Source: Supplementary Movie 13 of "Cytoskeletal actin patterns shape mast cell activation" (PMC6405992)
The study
The authors film the actin cortex of live RBL cells (rat basophilic leukemia, RBL-2H3, a model mast cell line) while the cells are activated through their IgE receptors by landing on glass coated with TNP-BSA and IgE. They use high-resolution eTIRF-SIM, which images about the bottom 100 nm of the cell, at the contact with the glass.

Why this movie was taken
To look at cortical actin and granule secretion together. Cyan is Lifeact-citrine, which labels F-actin. Magenta is Annexin V-Alexa 647, present in the imaging medium; it binds phosphatidylserine exposed at the plasma membrane during secretion and is used as a readout of granule release. No drug treatment is mentioned. This is a single-panel, two-colour zoom into a small area of the cell in Supplementary Movie 12. Frames are 20 s apart; the printed clock runs from 0 to 900 s (the supplement says about 8 min in total). Whether 0 s is the moment of first contact is not stated. Scale bar 1 µm.

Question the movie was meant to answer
How do the F-actin and Annexin V signals at one small site of the cell-glass contact behave over time, and are they related in space or timing?

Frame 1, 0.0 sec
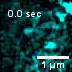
This patch of mast cell membrane rests on antigen-coated glass, backed by a cortex of actin filaments. In mast cells generally, antigen that crosslinks IgE on FcεRI receptors triggers Syk signalling and a calcium rise, which drive secretory granules to fuse with the plasma membrane and also prompt the cortex to remodel. The cortex could hinder fusion, because granules are hundreds of nanometres wide and must get through the mesh to reach the membrane. It could also help, since actin may assemble at fusion sites to move or compress granules. Annexin V in the medium can bind phosphatidylserine only where it becomes exposed on the outer face, so it should mark release sites, and the movie asks whether actin changes at the same place and time.

At this moment the cortex is in place but uneven: Lifeact shows a faint, irregular meshwork with small gaps, a few dense F-actin patches a few hundred nanometres across, and a larger accumulation at one corner of the field. The patches may be actin foci or short bundles; one frame cannot say. Annexin V shows only scattered specks near background, so there is no clear sign of secretion here yet, although the cell may already be signalling.

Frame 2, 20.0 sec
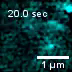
The cortex probably has not lost its dense F-actin in these 20 seconds; most of the apparent fading is a brief loss of focus. In the wider view of the same cell, every actin structure blurs at 20 s, and a labelled speck on the glass outside the cell broadens too, so small foci and mesh gaps cannot be read reliably. Here the lower focus and the corner accumulation are still present, only weaker, and the focus left of centre has become too diffuse to follow. The two moderate patches in the dim band may be blurred actin, so I would not call them new.

What the cell is clearly doing is spreading: in the wider view its edge moves from about 1.3 to about 2.6 µm beyond this site, so this is cortex left behind a fast-advancing margin. In other cells cortical filaments are replaced within tens of seconds by Arp2/3, formins and cofilin, so real turnover is likely, but this frame cannot measure it.

Annexin V stays at background, so there is no detectable phosphatidylserine exposure here yet.

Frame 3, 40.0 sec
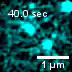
The cortex has more dense F-actin than at 0 s, the last sharp view, so assembly has outpaced loss at several sites over 40 s. The lower focus is now about 300 nm across, the corner accumulation has enlarged, and a curved patch roughly 400 nm long stands left of centre, where a smaller focus stood at 0 s. Because the intervening frame was out of focus, these are better read as two foci that persisted and grew than as foci that vanished and returned. Local nucleation, probably by Arp2/3, could add this much filament. RBL cells show cortical actin oscillations with periods near 40 s (PMC11378572), but a gain between two sharp frames cannot show one.

The mesh between patches is also brighter, with some linear strands. A gap several hundred nanometres wide has opened within the dimmer band of actin; local disassembly or displacement is likely there, since a change in membrane height would not open one gap while foci beside it grow.

Annexin V remains at background, so neither the foci nor the gap yet marks detectable secretion.

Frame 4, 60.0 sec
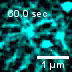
The cortex is reorganising from a diffuse mesh with isolated foci into a coarser network of linked strands. Straight Lifeact-rich strands now extend outward from the focus left of centre, giving it the look of an aster, and others run obliquely through the lower cortex, with emptier gaps between them. Filaments have probably been gathered into bundles by crosslinkers or myosin II, or elongated from the foci by formins; a change in membrane height alone would not create this pattern.

The small spot to the right has given way to a larger patch with a tapering tail, while the gap that opened earlier has narrowed beneath a new curved strand, so actin is accumulating along its edge rather than filling it evenly. The lower focus and the left-of-centre focus change shape but stay within about 150 nm of where foci stood at 0 s. These sites therefore probably keep nucleating or holding actin for at least a minute, even if their filaments turn over faster.

Annexin V is still at background, even in the gaps, so a thinner cortex here does not yet coincide with detectable secretion.

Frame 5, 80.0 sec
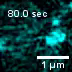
The cortex has lost its aster-like focus left of centre, while the rest of the apparent dimming is mostly a partial loss of focus. In the wider view of the same cell, fine actin detail weakens everywhere at 80 s, so the missing strands here are not evidence of depolymerisation, and no trough in a cortical oscillation need be invoked. Dense foci elsewhere in the cell still show through the blur, so the disappearance of the left-of-centre focus is more likely real. Its filaments may have been severed by cofilin or pulled away.

Between the former lower focus and the patch to its right, a single irregular patch about 600 nm across now stands. The two may have merged, or new actin may have assembled between them; blur would also help join close neighbours. A small spot just above survives where the curved strand ended.

Annexin V remains at background at both the large patch and the dimmer area, so no secretion is detectable at this site.

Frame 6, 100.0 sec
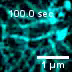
The cortex comes back into focus as a network of long strands, different from the one seen at 60 s. Two curved strands, one about 1.4 µm long, now cross the region of the former aster, and the lower mesh shows open gaps. Since the 80 s frame was blurred across the whole cell, this is a change built over up to 40 s rather than a rebound within 20 s. Formin-driven elongation, or bundling of the aster's filaments by crosslinkers or myosin II, could produce it.

The left-of-centre focus has not returned, so that loss was real. The large patch has become a compact focus about 350 nm wide with strands nearby, while actin has accumulated around the former small spot and the corner. The cortex is thus moving from isolated foci toward longer strands; one such change does not show an oscillation.

Annexin V stays at background, even in the actin-poor gap between the two strands, so this reorganisation has no detectable secretion partner here.

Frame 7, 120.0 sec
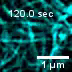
The cortex keeps roughly as much dense F-actin as at 100 s but rebuilds its layout, so this interval is mainly redistribution. The two long curved strands have given way to straighter ones, now joined by a new crosswise bundle. Myosin II tension could straighten existing bundles, but the lower strand has also lost its right half, so disassembly and new assembly probably contribute. SIM reconstruction can exaggerate such right-angle alignment.

The accumulation around the former small spot has largely cleared, while actin has increased at the nearby edge of the field. The compact focus has shrunk to about 250 nm, and a bent strand nearly 1 µm long now runs beside it, separated by a narrow gap. This could be actin spreading out of the focus or a separate bundle; one frame does not make it a ring around a granule.

Annexin V remains at background here, so no release is detectable at this site.

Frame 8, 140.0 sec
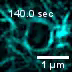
The cortex has cleared F-actin from one discrete spot and now frames it with an almost continuous actin ring, the clearest change in organisation so far. Within 20 s the crosswise bundle and mesh have given way to a rounded opening about 600 by 800 nm, with only a trace of Lifeact inside. The ring's right wall lies close to the former bent strand, so existing filaments may have been reused, with local disassembly and new bundling or myosin II tension completing the outline.

An opening this size could admit a large secretory granule, and a granule pressing on the membrane could push filaments aside. Locally lifted membrane would also look empty, although the sharp ring suggests real reorganisation. Beside the ring, the compact focus has become a larger, branched accumulation, while the corner accumulation has gone.

Annexin V is still at background inside the opening, so clearance precedes any detectable secretion here; whether release follows is still open.

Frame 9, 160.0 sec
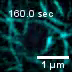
The site begins to bind Annexin V while the cortex holds the cleared spot open. A faint haze fills the opening and nowhere else; it is weak, about twice the field's background, but above every comparable area around it, whereas 20 s ago there was none. Phosphatidylserine has therefore probably become exposed here within about 20 s of the ring's appearance, as expected if a granule fused. Label loose in the medium is an unlikely source: in the wider view of this cell, the bare medium beside it shows no such signal.

The opening now measures about 0.7 by 1 µm and has lost its trace of Lifeact. Its left and lower walls have thinned to patchy mesh, while a dense segment of the right wall survives, so the clearing does not need a complete ring to persist. Local cofilin severing could remove the walls, and a docked or fused granule could keep new filaments out.

Outside the opening, the branched accumulation has shrunk to a compact focus, joined by a straight strand continuing from the ring's upper edge. Filaments were probably released from the dense actin and rebundled, perhaps under myosin II tension.

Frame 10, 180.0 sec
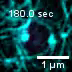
The cortex is rebuilding the wall of the cleared spot without refilling it, so the thinning at 160 s was temporary rather than the start of the ring's collapse. Dense F-actin has appeared on the left wall as a focus about 250 nm across, beneath a thick curved bundle that runs outward into the mesh. The surviving right-hand segment has also grown, and only thin actin closes the outline above and below. Arp2/3 nucleation at the rim, plus filaments swept together by myosin II, probably feeds these foci.

Growth beside an empty centre suggests that something keeps filaments out: a docked or fused granule, locally lifted membrane, or signalling that favours disassembly there. The loss of the oblique strands above and to the right shows that the gain is local.

Annexin V inside the opening has about doubled in 20 s and matches its outline. Free label beside the cell stays at background, so this is better explained by Annexin V binding exposed phosphatidylserine than by medium filling a pocket. Granule fusion is the likely cause, though no granule is labelled.

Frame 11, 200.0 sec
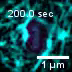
The cortex is drawing the foci beside the cleared spot into long bundles along its sides, while Annexin V rises inside it. The left-hand focus and curved bundle have joined into a continuous wall about 700 nm long, and the right-hand segment has extended into a strand that runs past the opening and out into the mesh. Formin elongation, or bundling under myosin II tension, would give such straight, tapering shapes better than Arp2/3 branching alone. The right wall sits about 100 nm closer in, so the opening is slightly narrower but not closed.

Annexin V has now risen for three frames in a row, by about 70% in the last 20 s, and stays within the actin walls. This steady gain from 160 s makes phosphatidylserine exposure, and so granule fusion, likely, starting about 20 s after the ring first framed the opening. A faint central strip also carries some Lifeact signal, perhaps actin returning or a reconstruction artefact.

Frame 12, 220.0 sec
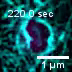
The cortex has re-formed a nearly continuous actin ring around the cleared spot, this time with Annexin V signal inside it. A smooth arc now closes the upper right, where only thin strands lay at 200 s. The right wall has thickened and curves under the opening instead of running out into the mesh, so the straight bundles I described then were a passing stage. Only the lower left remains thinly closed. New filaments nucleated at the membrane rim, with myosin II bending and gathering bundles, could build such an arc in 20 s. The left wall bulges inward, but the opening stays about 1 µm long, so there is no clear constriction.

Outside, the neighbouring focus has shrunk and the mesh beyond the upper right has thinned, which suggests local recruitment at the ring.

Annexin V is again stronger and bounded by the ring, in keeping with continued binding to phosphatidylserine exposed after fusion. The near-closed ring does not interrupt the gain. The faint central strip persists, so it is not single-frame noise.

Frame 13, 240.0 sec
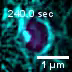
The cortex is breaking up one wall of the ring while the opposite wall keeps its arc. The left wall has split in two: its upper part is now a straight bundle about 100 nm farther out, running past the ring into the mesh. Its inward bulge has condensed into a separate focus about 400 nm long at the rim. Myosin II tension could have pulled the bundle off the rim, with Arp2/3 nucleation or bundling feeding the focus, though disassembly and regrowth within 20 s would look the same. The right arc has smoothed, leaving the opening rounder but still about 1 µm long, so the focus is not closing it. Outside, the neighbouring focus has gone.

Annexin V still fills the opening and is slightly stronger toward its middle, overlapping the faint Lifeact strip. Its continued gain beside a broken wall supports phosphatidylserine exposure that does not need an intact ring. Free label in the medium beside the cell remains at background, so a simple medium-filled pocket would not look like this.

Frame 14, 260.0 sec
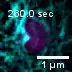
The cortex has dismantled the right arc of the ring within 20 s, so its actin is now lopsided, dense only on the left. Only faint Lifeact traces mark where the arc stood. Cofilin severing and depolymerisation could do this. The mesh beyond the arc has dimmed too, so a slight lift of the membrane on that side may contribute. On the left, the straight bundle has given way to two crossing strands, one reaching the rim focus, which has shrunk to about 200 nm but stays in place. The split I described at 240 s was therefore brief; myosin II or crosslinkers could have drawn the strands back to the rim, though new assembly is equally possible.

Annexin V is slightly stronger, most of all in the lower part of the patch, yet keeps nearly the same outline, about 1 µm long. A dense actin wall is therefore not needed to confine it. Phosphatidylserine on a fused granule's membrane would stay put like this if the granule has not flattened into the plasma membrane.

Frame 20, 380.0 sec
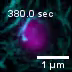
The site is steadily gaining Annexin V while its actin wall is dismantled. Annexin V nearly doubles over these two minutes, within a patch that holds its size (about 0.7 by 0.85 µm at half-maximum), becomes rounder and now reaches under the left strand. Pooled medium should fill a pocket within seconds, and label in the medium beside the cell gives no visible signal, so this slow rise favours progressive binding to phosphatidylserine exposed by granule fusion. Slow access of Annexin V beneath the cell could set the pace.

The rim focus regrew and spread along the left wall, stayed dense until about 340 s, then dwindled within 40 s to a thin strand with a small foot. Nucleation there probably waned while cofilin kept severing. The right side regained at most a thin, faint line, glimpsed at 340 s, and denser strands stay several hundred nanometres away. The mesh has thinned widely too, and in the wider view Lifeact falls over several micrometres around the site, so this is regional rather than local loss, perhaps with some bleaching. Annexin V's rise thus tracks neither the focus's growth nor its loss, and no actin coat closes over the site.

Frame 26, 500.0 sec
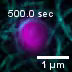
The fused compartment, if that is what this site is, keeps accumulating Annexin V while the cortex swaps its dense left wall for a thin rim. The wall briefly thickened at 400 s, faded by 420 s and was gone by 440 s. A faint Lifeact outline, including a thin arc on the right, then hugged the patch, and by 500 s a crescent about 400 nm long had built up on its upper left. Nucleation probably restarted at the membrane edge, though overlapping signals or reconstruction could create some of the faint outline.

Annexin V rose through both loss and regrowth, so its rise still does not follow rim actin. Its patch keeps its size, whereas free lipids should spread within seconds. Phosphatidylserine may therefore be held in a granule that has not flattened into the plasma membrane, or immobilised by bound Annexin V.

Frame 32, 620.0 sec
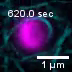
The cortex has rebuilt dense actin on the right rim of the site, which had carried only a thin line since the early ring broke. Up to 580 s, the densest actin stayed along the upper-left rim and top, at times continuous with a strand running into the mesh. A thin arc then extended over the upper right and by 600 s was a smooth, dense band about 1 µm long, which dimmed within 20 s as the upper-left crescent faded. Nucleation may have spread along the curved membrane, or a bundle may have slid around it.

Annexin V gained about another fifth over the interval, most strongly on the left, away from the new arc, so its gain again does not follow local actin. The patch keeps its size and does not shrink beneath the arc. In other secretory cells, actin coats squeeze or stabilise fused granules (PMC7348895); this partial, transient arc shows no squeezing and could at most help hold the shape.

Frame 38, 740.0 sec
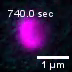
The site keeps its Annexin V while the cortex around it thins to faint traces of F-actin. The right arc thinned at 640 s, broke into patches at 660 s and was gone by 680 s. A compact focus flared on the upper-left rim at 700 s, probably from a burst of nucleation, and faded within 20 s. The wider mesh looked fuller at 660 and 700 s and poorer at 680 and 740 s.

These quick swings need not be assembly and disassembly. Annexin V tends to move the opposite way, highest at 680 and 740 s when actin looks poorest. Small shifts of focus or membrane height would do this, if the Annexin V compartment reaches deeper into the cell than the thin cortex. Beneath them runs a slower loss: even the fuller frames carry less Lifeact than at 600 s, from depolymerisation, bleaching or both.

Annexin V is near display saturation on the left, and its patch keeps its size without an arc. This weakens my 620 s suggestion that the arc helps hold the shape. Phosphatidylserine retained in an unflattened fused granule still fits.

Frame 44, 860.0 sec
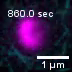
The site has stopped gaining Annexin V, while the surrounding cortex shows it can still assemble filaments. Annexin V fluctuates by about 10% around a plateau, the left-sided crescent is bright throughout, and the patch keeps its size. Available phosphatidylserine may be nearly all bound, with no new exposure, or bleaching may offset further binding; saturated display also hides small gains. Around the patch a weak, diffuse Annexin V signal has been building since about 500 s, only a few percent of the patch's. A little phosphatidylserine may be exposed or escaping into the nearby membrane, though a rising background is not excluded.

Lifeact returned briefly at 760 s on the upper-left rim and in the mesh, faded by 780 s, and stayed sparse until 860 s, when strands reappeared to the lower left and right of the site. Renewed nucleation and bundling could build them, but a small focus or height change is as likely, because Annexin V dips when strands appear at 760 s. Bleaching alone would not bring strands back, though they are fainter than those at 600 s. The new strands pass a few hundred nanometres outside the patch and form no ring, so the cortex does not re-coat or compress the site. This favours a persistent, unflattened fused granule.

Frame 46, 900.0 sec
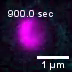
The site ends the movie with Annexin V still concentrated in the same left-sided crescent, while the cortex again shows no clear strands. At 880 s a curved strand remained to the right and a thinner one to the lower left; by 900 s only diffuse Lifeact signal is left, mostly to the right. Annexin V moved the opposite way, dimming by about a fifth at 880 s and recovering by 900 s. Loss and rebinding of that much label within 40 s is unlikely, so a small change in focus or compartment height probably explains the dip and may also explain why the strands disappear. The plateau stands, and filament disassembly in this last step is unproven.

Over the movie, actin and Annexin V are related in place and order: actin cleared first, at 140 s, and Annexin V appeared in that opening by 160 s. Later actin changes did not track its rise. This fits granule fusion with phosphatidylserine retained afterward, but this site alone cannot show that clearance causes release.

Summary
In activated mast cells, granules must reach the plasma membrane through the actin cortex; fusion can expose phosphatidylserine, which Annexin V then binds. From 0 to 120 s the cortex went from persistent foci to an aster-like focus and then long strands, with Annexin V at background; apparent actin losses at 20 and 80 s were mostly focus loss across the whole cell. At 140 s an actin ring framed a cleared spot about 600 by 800 nm, and by 160 s weak Annexin V signal filled it. The rim then broke and regrew repeatedly: a near-complete ring at 220 s, right arc lost at 260 s, left wall gone by 440 s, a new right arc at 600 s. No dense actin refilled the centre. Annexin V rose for about ten minutes in a patch of constant size (about 0.7 by 0.9 µm at half-maximum), then levelled off around 740–860 s as a left-sided crescent. The surrounding cortex thinned overall. Granule fusion with retained membrane fits best, but no granule was labelled.

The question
The movie answers this partly. The signals are clearly related in space: Annexin V appears inside the actin-cleared opening (160 s) and grows there (380 s). They are related in order: the ring-framed clearing came at 140 s with no Annexin V, and detectable Annexin V followed within 20 s. After that, timing uncouples: Annexin V kept rising through wall loss at 440 s and arc regrowth at 600 s, and stayed strong at 900 s with little actin left. The wider view of the same cell (Movie 12, to 560 s) supports the order: Lifeact fell 20 to 80 s before Annexin V rose at 10 of 17 bright sites, although the central cortex was thinning everywhere, so some of this is shared timing. Medium beside the cell shows no visible Annexin V signal, so loose label in a membrane pocket is unlikely to explain the patch. The movie cannot show that clearance permits release, because nothing was perturbed, Annexin V binding may lag fusion, and lifted membrane could also empty the Lifeact layer. In other mast cell work, stabilising actin inhibits secretion and blocking its polymerisation enhances it (PMC8007931).

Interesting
1. Annexin V accumulates for about ten minutes while its patch keeps its size. A fused granule may stay unflattened, with slow label entry or continued phosphatidylserine exposure. A neighbouring site under 3 µm away behaves differently, levelling off by about 140 s and then losing half its central signal, so retention may vary between granules. Weak diffuse Annexin V also builds around this patch after about 500 s, so some escape is possible. A pH-sensitive granule marker and photobleaching of Annexin V would separate fusion, slow binding and lipid trapping.

2. Annexin V ends as a crescent on the left, roughly where the dense left wall stood earlier (200 to 380 s). The lopsidedness is slight at first, clear by about 400 s and reaches twofold late, long after the wall had gone. Membrane there could lie closer to the glass, or actin could have shaped the compartment. The asymmetry is clear; the link to actin is a guess. Three-dimensional imaging with a membrane marker, with and without Arp2/3 inhibition, would test it.

3. Rim actin regrows repeatedly while the centre gains no dense coat and shows no squeezing. Something, perhaps the granule or local signalling, may exclude filaments. I am fairly confident in the pattern at 140 to 620 s, but later frame-to-frame actin swings tend to run opposite to Annexin V and may be focus or height changes. Faster imaging with focus control, membrane-height measurement and granule labelling, across many sites, could decide.

